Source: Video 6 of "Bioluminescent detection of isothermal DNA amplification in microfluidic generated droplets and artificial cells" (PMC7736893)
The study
The authors put a DNA amplification reaction (LAMP) and its light-producing reporter (BART) into small water droplets and into artificial cells called eDIBs. No living cells are used. In an eDIB, water droplets (cores) sit in oil inside a hydrogel shell, separated from each other and from the shell by lipid bilayers. In BART, pyrophosphate released by DNA synthesis is converted to ATP, which luciferase uses to emit light.

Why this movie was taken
To follow eDIBs with one to four cores, output into aqueous-containing wells and not held in place. Each core was loaded with reagents and artificial 35S promoter template (2.6 × 10^8 copies per droplet). The reaction is started by heating (LAMP–BART is run at 60 °C). The grey background is a still photograph taken before acquisition; coloured dots overlaid on it are detected photons. Which well holds which eDIB is not stated. One frame per 10 s, 120 frames, 1200 s in total; no scale or clock given.

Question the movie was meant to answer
Where and when is light emitted in each eDIB, and can individual cores be told apart and followed?

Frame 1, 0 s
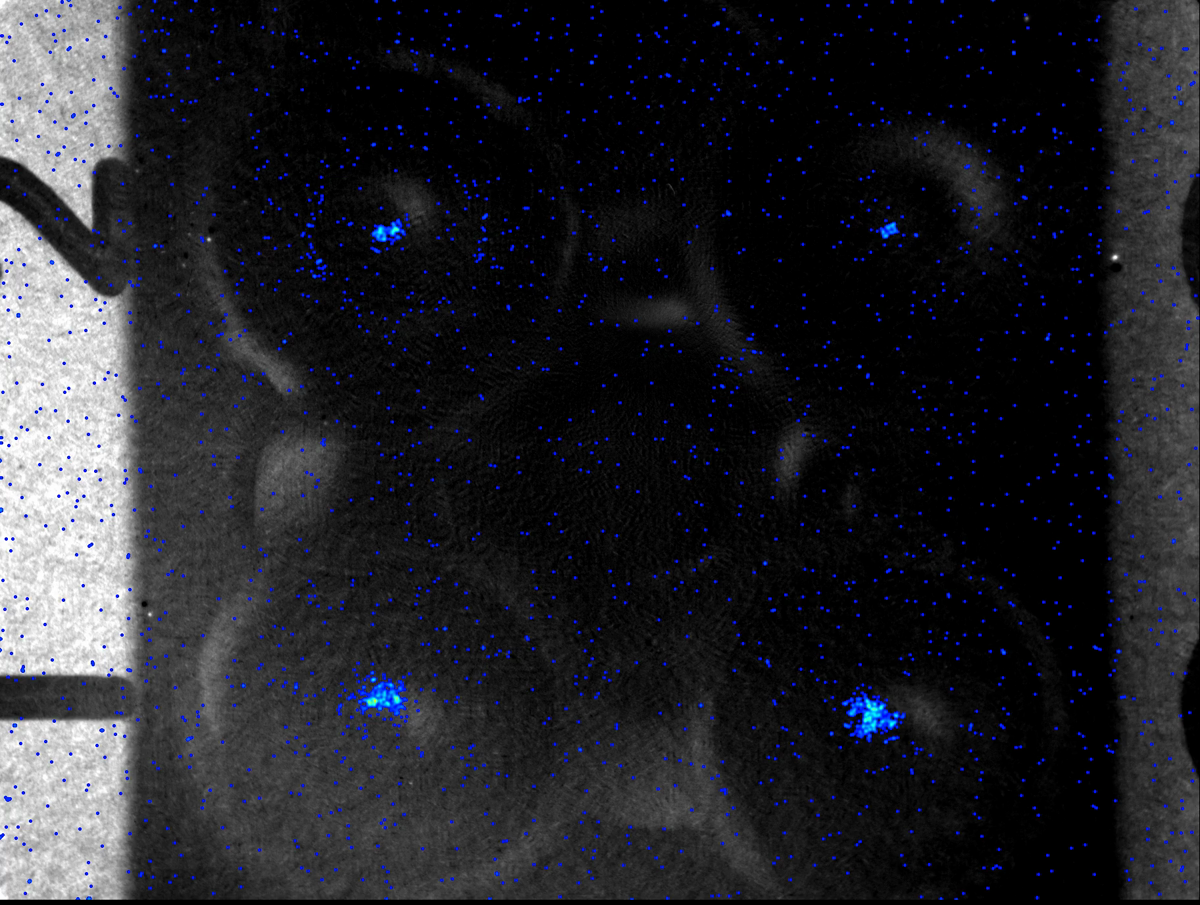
Each well should hold an eDIB, an artificial cell whose water cores sit in oil inside a hydrogel shell, with lipid bilayers separating the cores from one another and from the shell. Each core is a separate reactor: at about 60 °C, a strand-displacing polymerase copies the 35S promoter template and releases pyrophosphate, ATP sulfurylase turns this into ATP using APS, and luciferase uses the ATP to emit light. In other BART work, light decays from an initial background fed by dATP, flares as ATP builds up during amplification, then switches off when APS runs out and free pyrophosphate inhibits luciferase (PMC2994769). The experiment asks whether cores sharing one shell fire at distinguishable times and places, although these free eDIBs may drift.

The luciferase is already working weakly in all four wells, each with one small photon cluster. Two clusters are broader and richer in photons, the other two small and sparse, perhaps because they contain fewer cores or less active ones. No cluster resolves into separate cores. This early glow is probably the dATP background, though traces of ATP or amplification just beginning could add to it; one frame cannot decide. The loose halo around one sparse cluster is probably light scattered within the well, and the photons sprinkled everywhere are mostly detector background.

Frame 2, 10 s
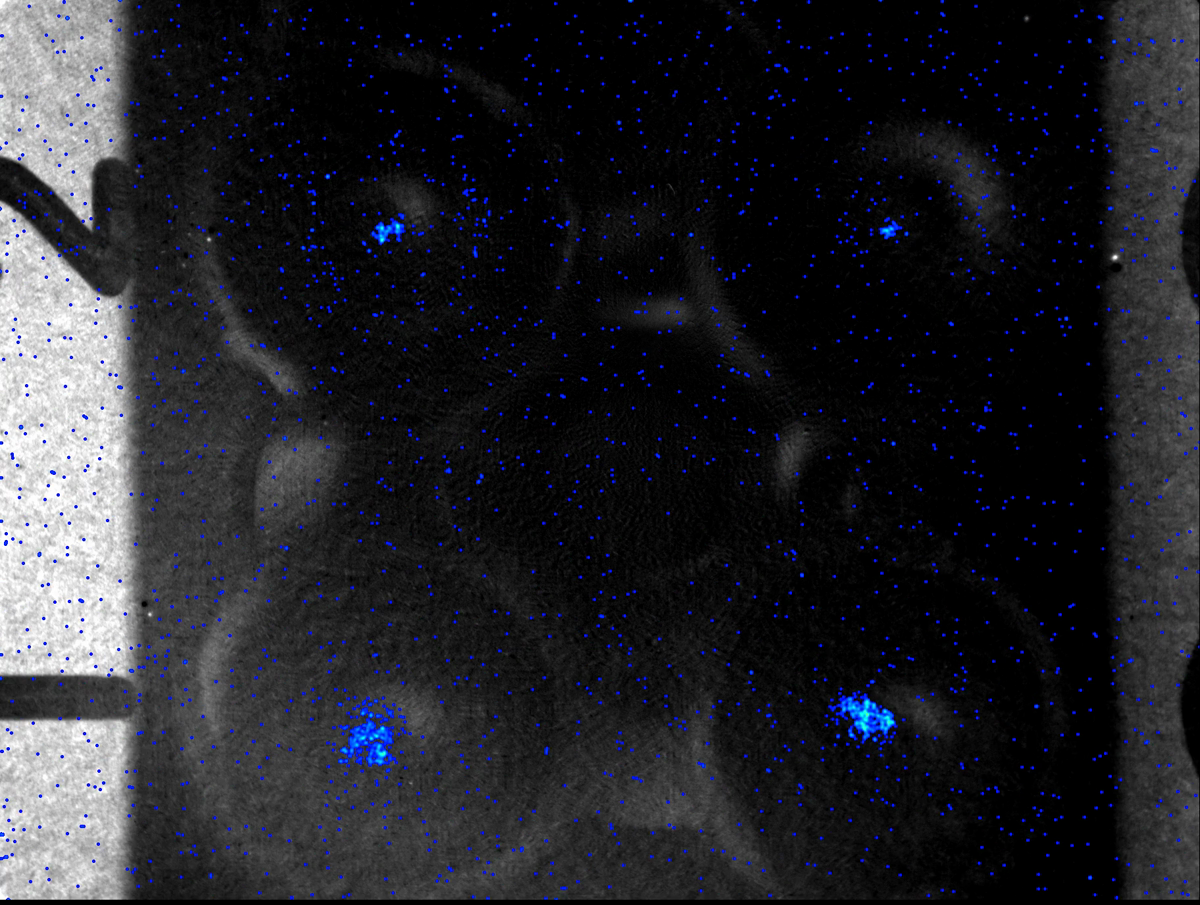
The lower-left eDIB has probably been carried bodily through its well while its cores keep emitting. Its whole photon cluster shifts by about its own width toward the near edge of the field, and no glow stays behind. A new core lighting as another went dark could mimic this, but LAMP–BART output normally changes over minutes, so drift or rolling of an untethered capsule, perhaps driven by convection in the warming medium, fits better. The cluster is also more spread out and less intense at its centre. Movement during the exposure could do this, as could cores turning into a different view, so it need not mean a change in luciferase output.

The lower-right eDIB shifts only slightly, and the two upper ones stay put at similar output. The upper-left halo persists around its source, which supports scattered or reflected light over chance counts. Cluster breadth is therefore a poor guide to core number, and individual cores remain unresolved.

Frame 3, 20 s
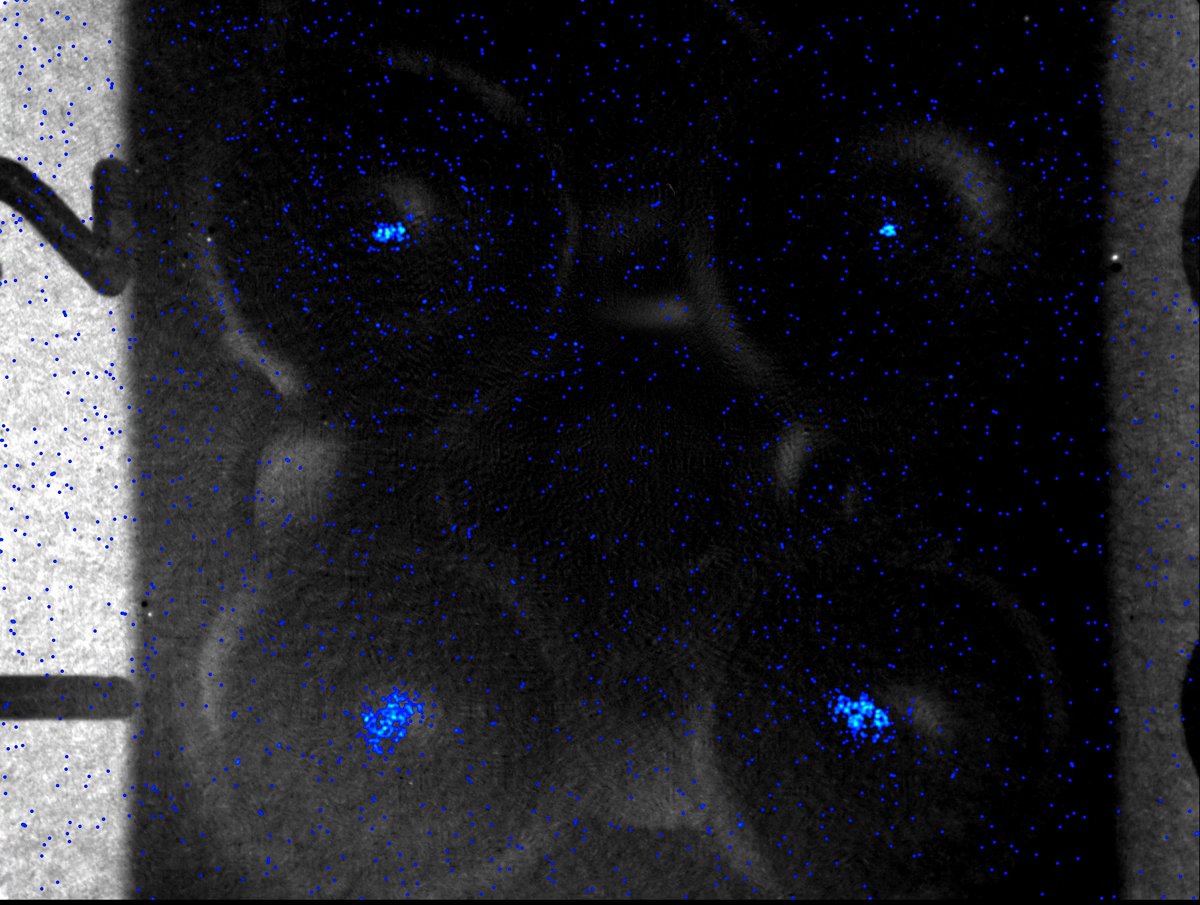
The lower-left eDIB is still moving freely in its well, now back away from the edge it approached in the last interval, by roughly half its cluster's width. Its cores have kept emitting throughout, and no glow remains at the old site. This reversal argues against a steady one-way drift and suggests the capsule is rocking or circulating in the medium, probably driven by convection. It also makes one core going dark as another lights less likely, since LAMP–BART would hardly switch back and forth within 10 s. The cluster is stretched along its line of travel, so motion during the exposure could explain the shape, although a pair or row of cores would look similar.

The other three eDIBs hold position, and none shows a change in output beyond photon-count flicker. Luciferase is therefore still near its starting level, with no sign yet of a burst of pyrophosphate from DNA synthesis. Individual cores remain unresolved.

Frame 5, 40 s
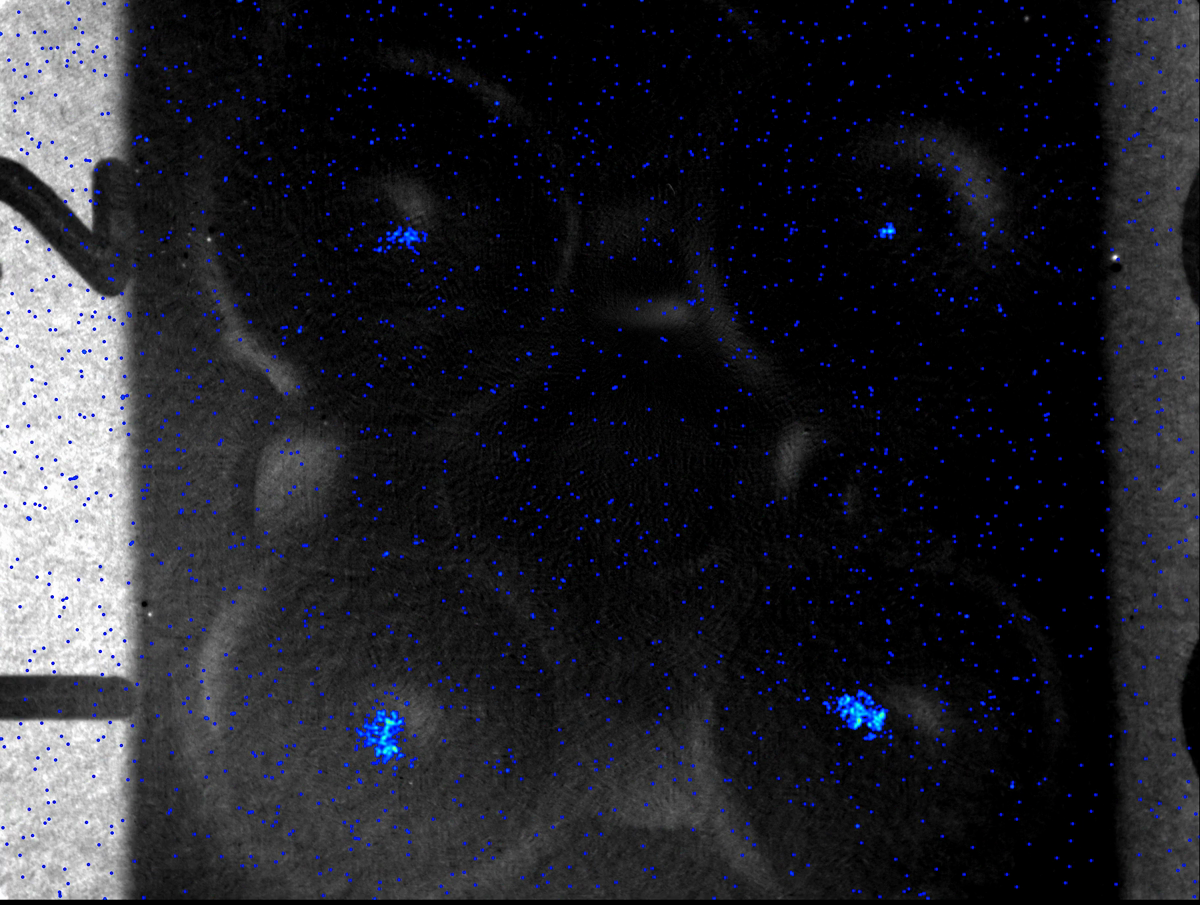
The lower-left eDIB has slowed. Its photon cluster slips back only a little toward the near edge by 30 s, then stays almost in place to 40 s. As it slows, the cluster tightens and its centre regains intensity. This supports the earlier idea that movement during the exposure had spread the light, so the brighter centre need not mean faster ATP supply to luciferase. It is taller than wide, which could be a row of cores or residual motion.

The upper-left eDIB, still until now, begins to shift sideways between 30 and 40 s, by less than its cluster's width. Its light is drawn out along that path, and its halo looks sparser, as might happen if scattered or reflected light depends on where the capsule sits.

The two right-hand eDIBs hold position and output. With no sustained brightening anywhere, a pyrophosphate surge from DNA synthesis is not yet evident, and individual cores remain unresolved.

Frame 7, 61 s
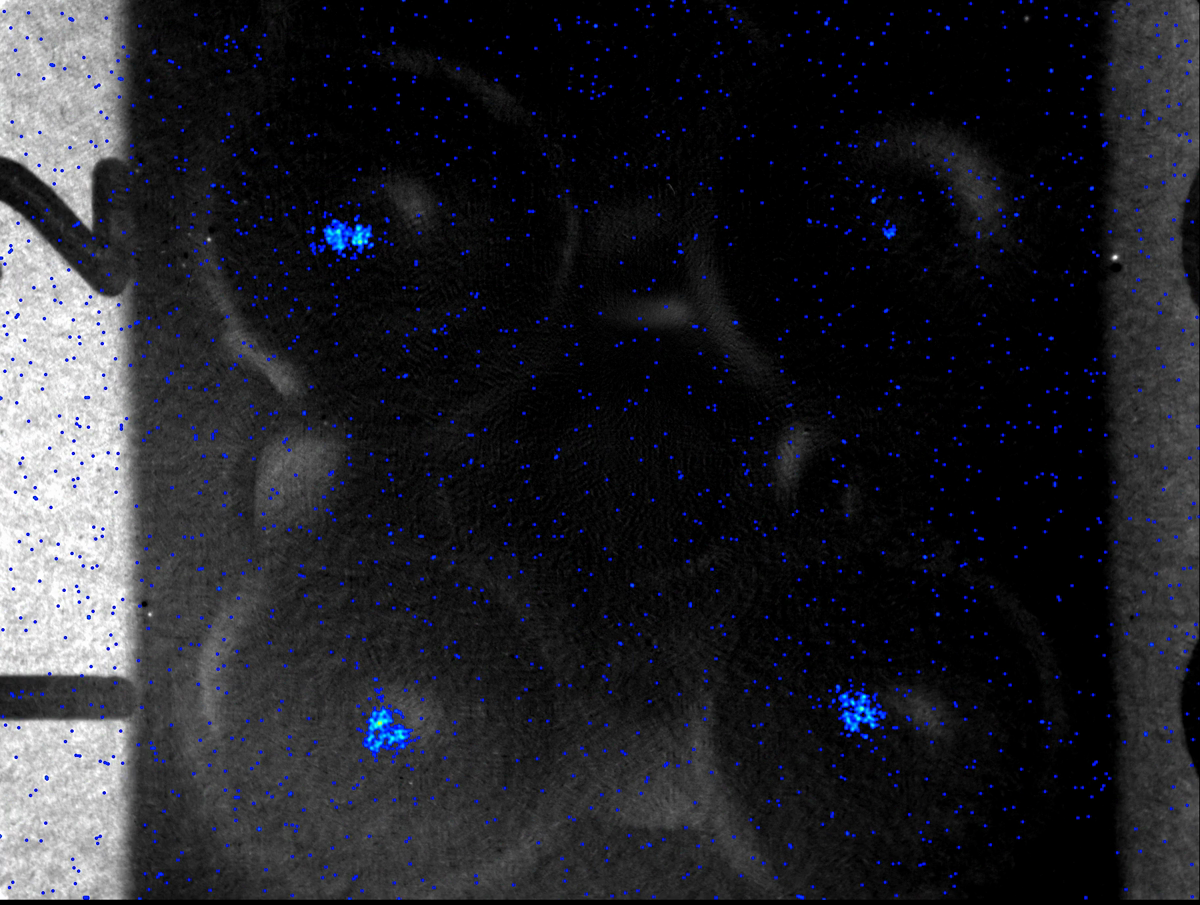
The upper-left eDIB has moved sideways by about one cluster width, and its cores now send far more light to the camera. At 50 s its photons span both the old and new sites, mostly the new one, as expected if the capsule travelled during the exposure; by 61 s the old site is dark. The compact source now rivals the lower eDIBs, while the loose halo has largely gone. Because this gain came with the movement, the cores were probably obscured or their light scattered before, rather than DNA synthesis suddenly surging, though some real rise in luciferase output is possible. My early suggestion that this eDIB had fewer or less active cores is therefore weakened.

Its light now forms two adjoining lobes, the first hint of separate cores, although a pause at two positions during one exposure could look the same. The lower eDIBs stay put with only small changes in shape, and the upper-right one remains faint.

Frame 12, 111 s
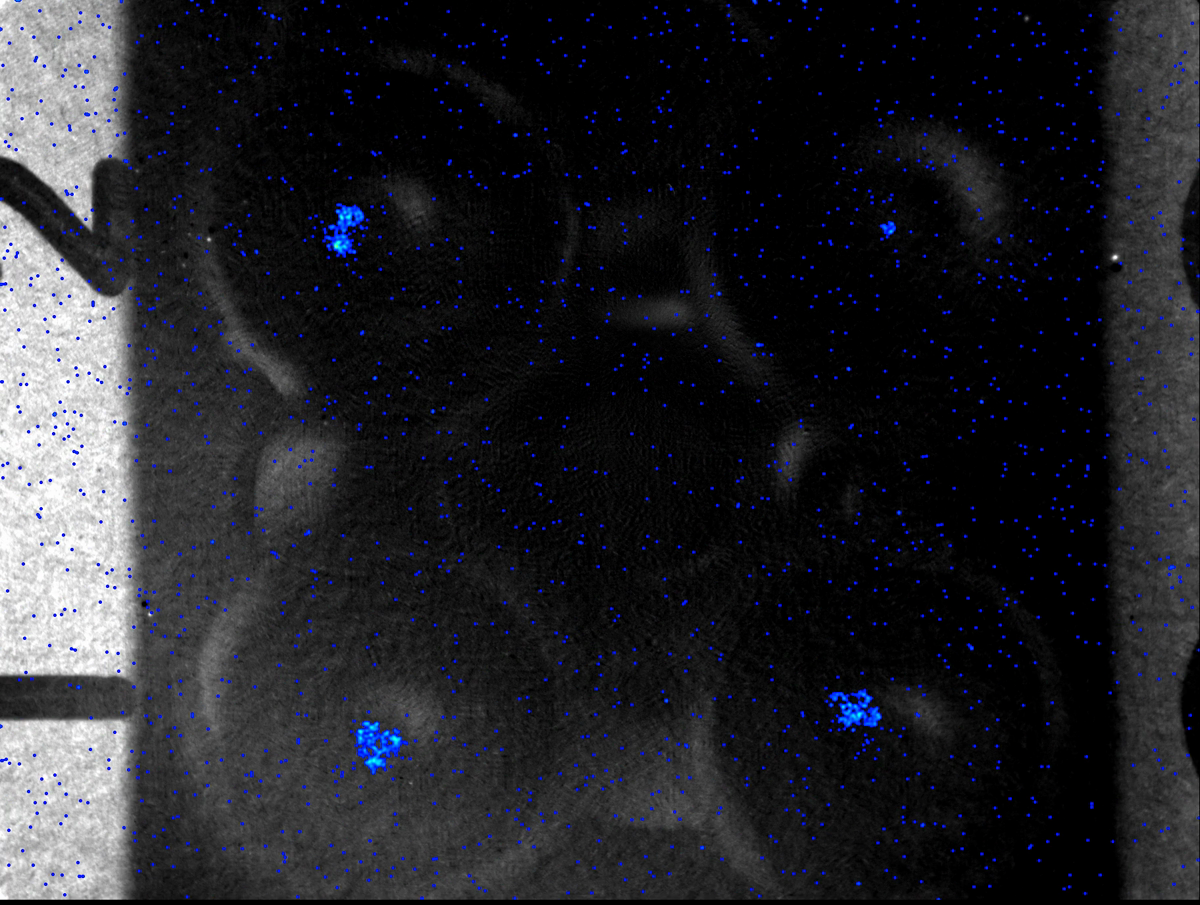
The upper-left eDIB is turning while it rocks a little within its well, and the turn now separates at least two light-emitting cores. Its paired lobes lie side by side until 81 s, tilt by 91 s, steepen by 101 s and stand nearly end to end at 111 s, a turn of roughly 70 to 80° mostly within 30 s. The lobes keep a broadly similar spacing through the turn, with a gap between them at 111 s. This makes my earlier alternative, one source pausing twice during an exposure, unlikely. Either the whole capsule is rotating or the cores are swinging together through the oil, perhaps held by their shared bilayer. Each lobe can be followed through the turn, but one could still hide a further core. Both stay similarly bright, so luciferase activity seems comparable in the two.

The lower-right eDIB dims without moving: by 71 s it emits about a third less than at 40 s, and it stays at that level to 111 s. The upper-right one also gives roughly half its starting light. In other BART work the dATP-fed background decays in this way as luciferase is inhibited by its products and slowly loses activity in the heat (PMC2994769), which probably explains part of the loss; a change of viewing angle could explain the sharper drop. The lower-left eDIB creeps slowly toward the near edge at steady output. No eDIB brightens steadily, so a pyrophosphate surge is not yet evident.

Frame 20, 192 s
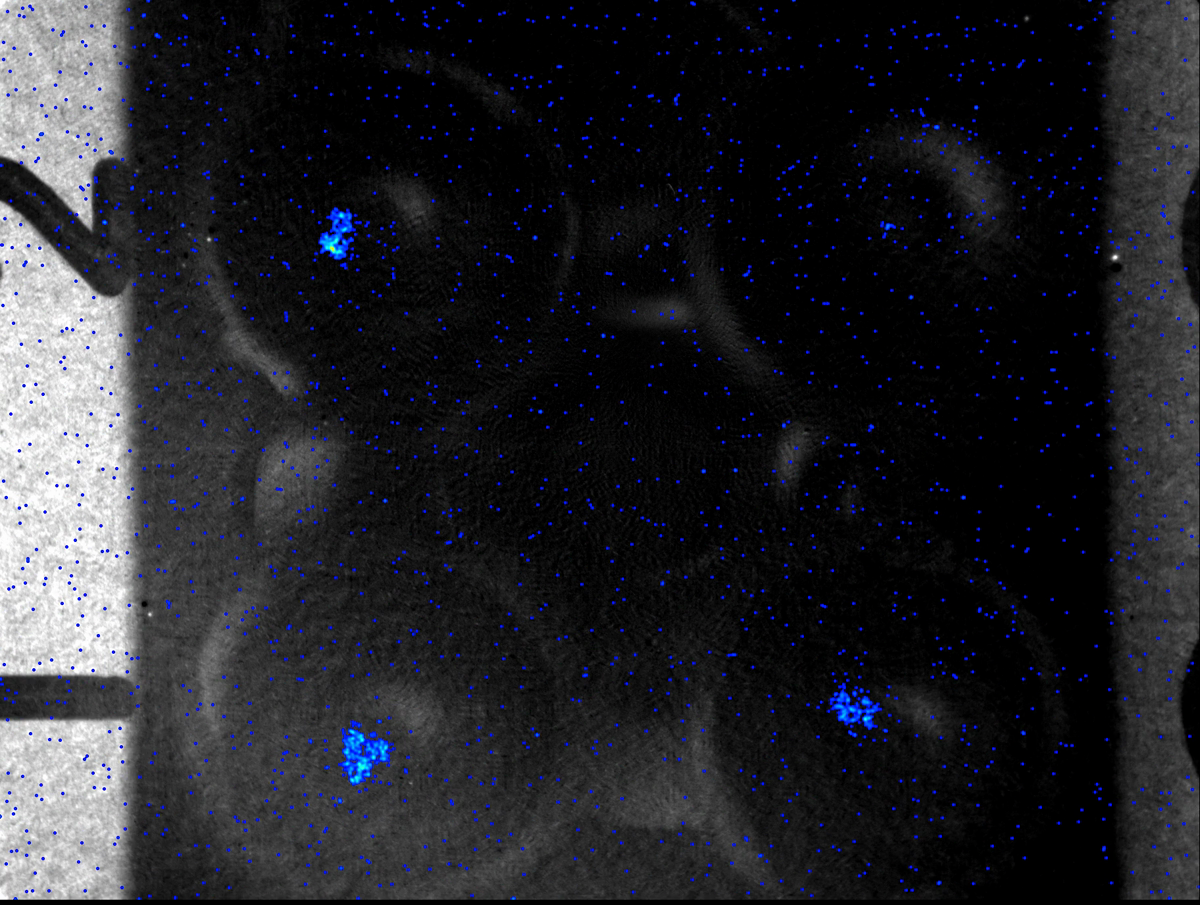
The cores still show no pyrophosphate surge, and luciferase is probably working mainly on its background substrates. The lower-right eDIB drifts down to its weakest output near 151 s and has only just begun to recover by 192 s; the upper-right one flickers at about half its first level. This fits the early decay of BART background better than amplification, while the lower-left eDIB holds its output and edges up by 192 s, a gain too small to call.

The upper-left eDIB's turn ends with a swing back. Its two lobes blur together at 121 s, lie tilted again at about 40° at 131 s, then return nearly end to end by 141 s and keep about that orientation to 192 s, while the pair slips slightly sideways. The capsule, or the core pair within the oil, therefore rocked before settling instead of simply stopping.

The lower-left eDIB has crept a little further toward the near edge, and its light repeatedly forms a three-cornered outline, clearest from 151 s. An arrangement that persists through slow drift is better explained by three cores packed together than by motion blur, although the lobes still overlap. The lower-right eDIB stays put and remains lumpy, with several cores plausible but uncountable. The upper-right one gives too few photons to tell weakening luciferase from partial obstruction.

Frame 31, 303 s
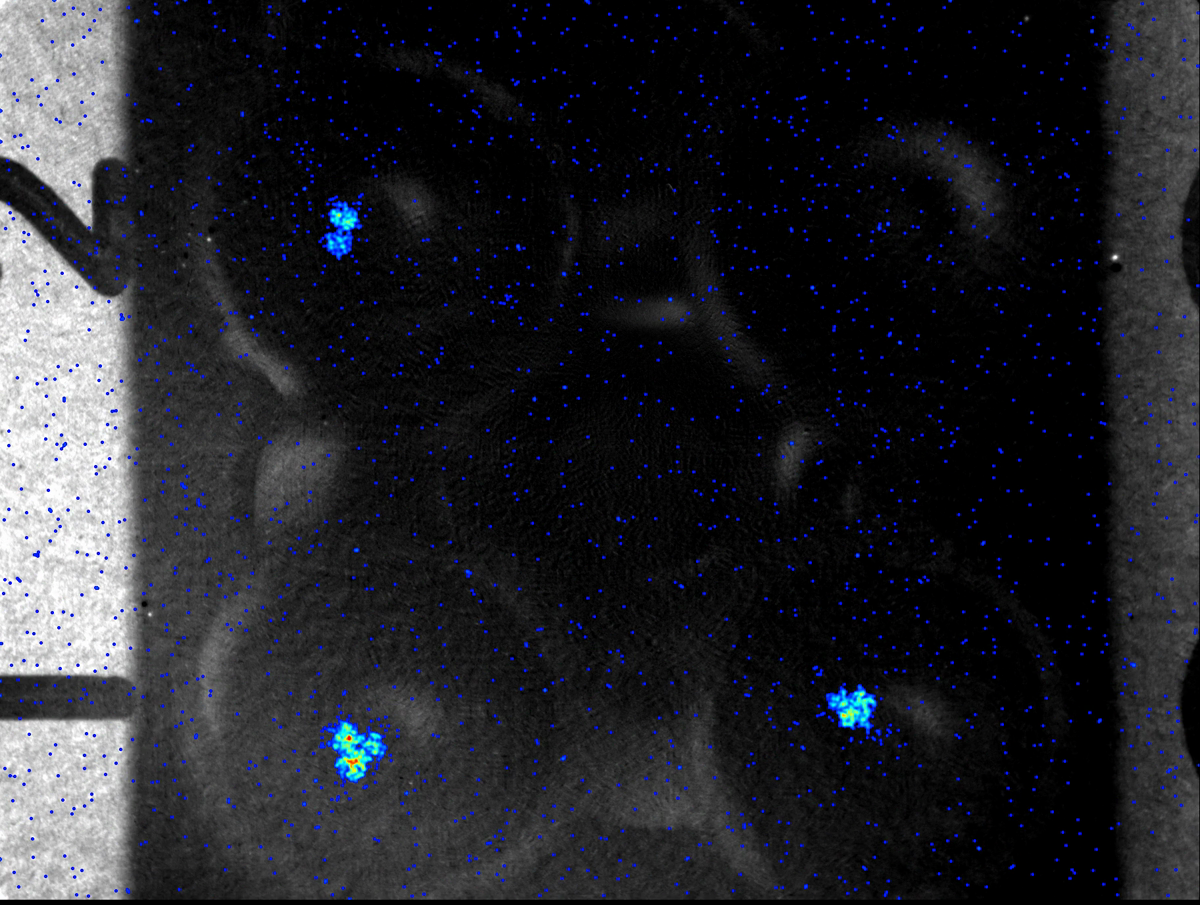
DNA synthesis is now probably accelerating in three of the four eDIBs, releasing pyrophosphate that sulfurylase converts into more ATP for luciferase. Both lower eDIBs climb from about 200 s and have gained roughly 80% by 303 s; the lower-left one is simply the brighter. The upper-left one rises more modestly, by about a third. The lower-right eDIB brightens without moving, so a better view cannot easily explain its gain. Continued warming of the enzymes could contribute, but a sustained rise over 100 s fits early amplification, and its near-synchrony fits equal template doses heated together.

As photons accumulate, the lower-left eDIB separates into three lobes, strengthening the three-core reading. All three emit, although the one on the right is weaker at 303 s, perhaps a slower reaction or partial overlap in depth. The upper-left eDIB's two lobes stay aligned nearly end to end. The lower-right eDIB's cores remain uncountable. The upper-right one shows no rise and is at its faintest, about a quarter of its first level, so slow or failed amplification and obstruction both remain possible.

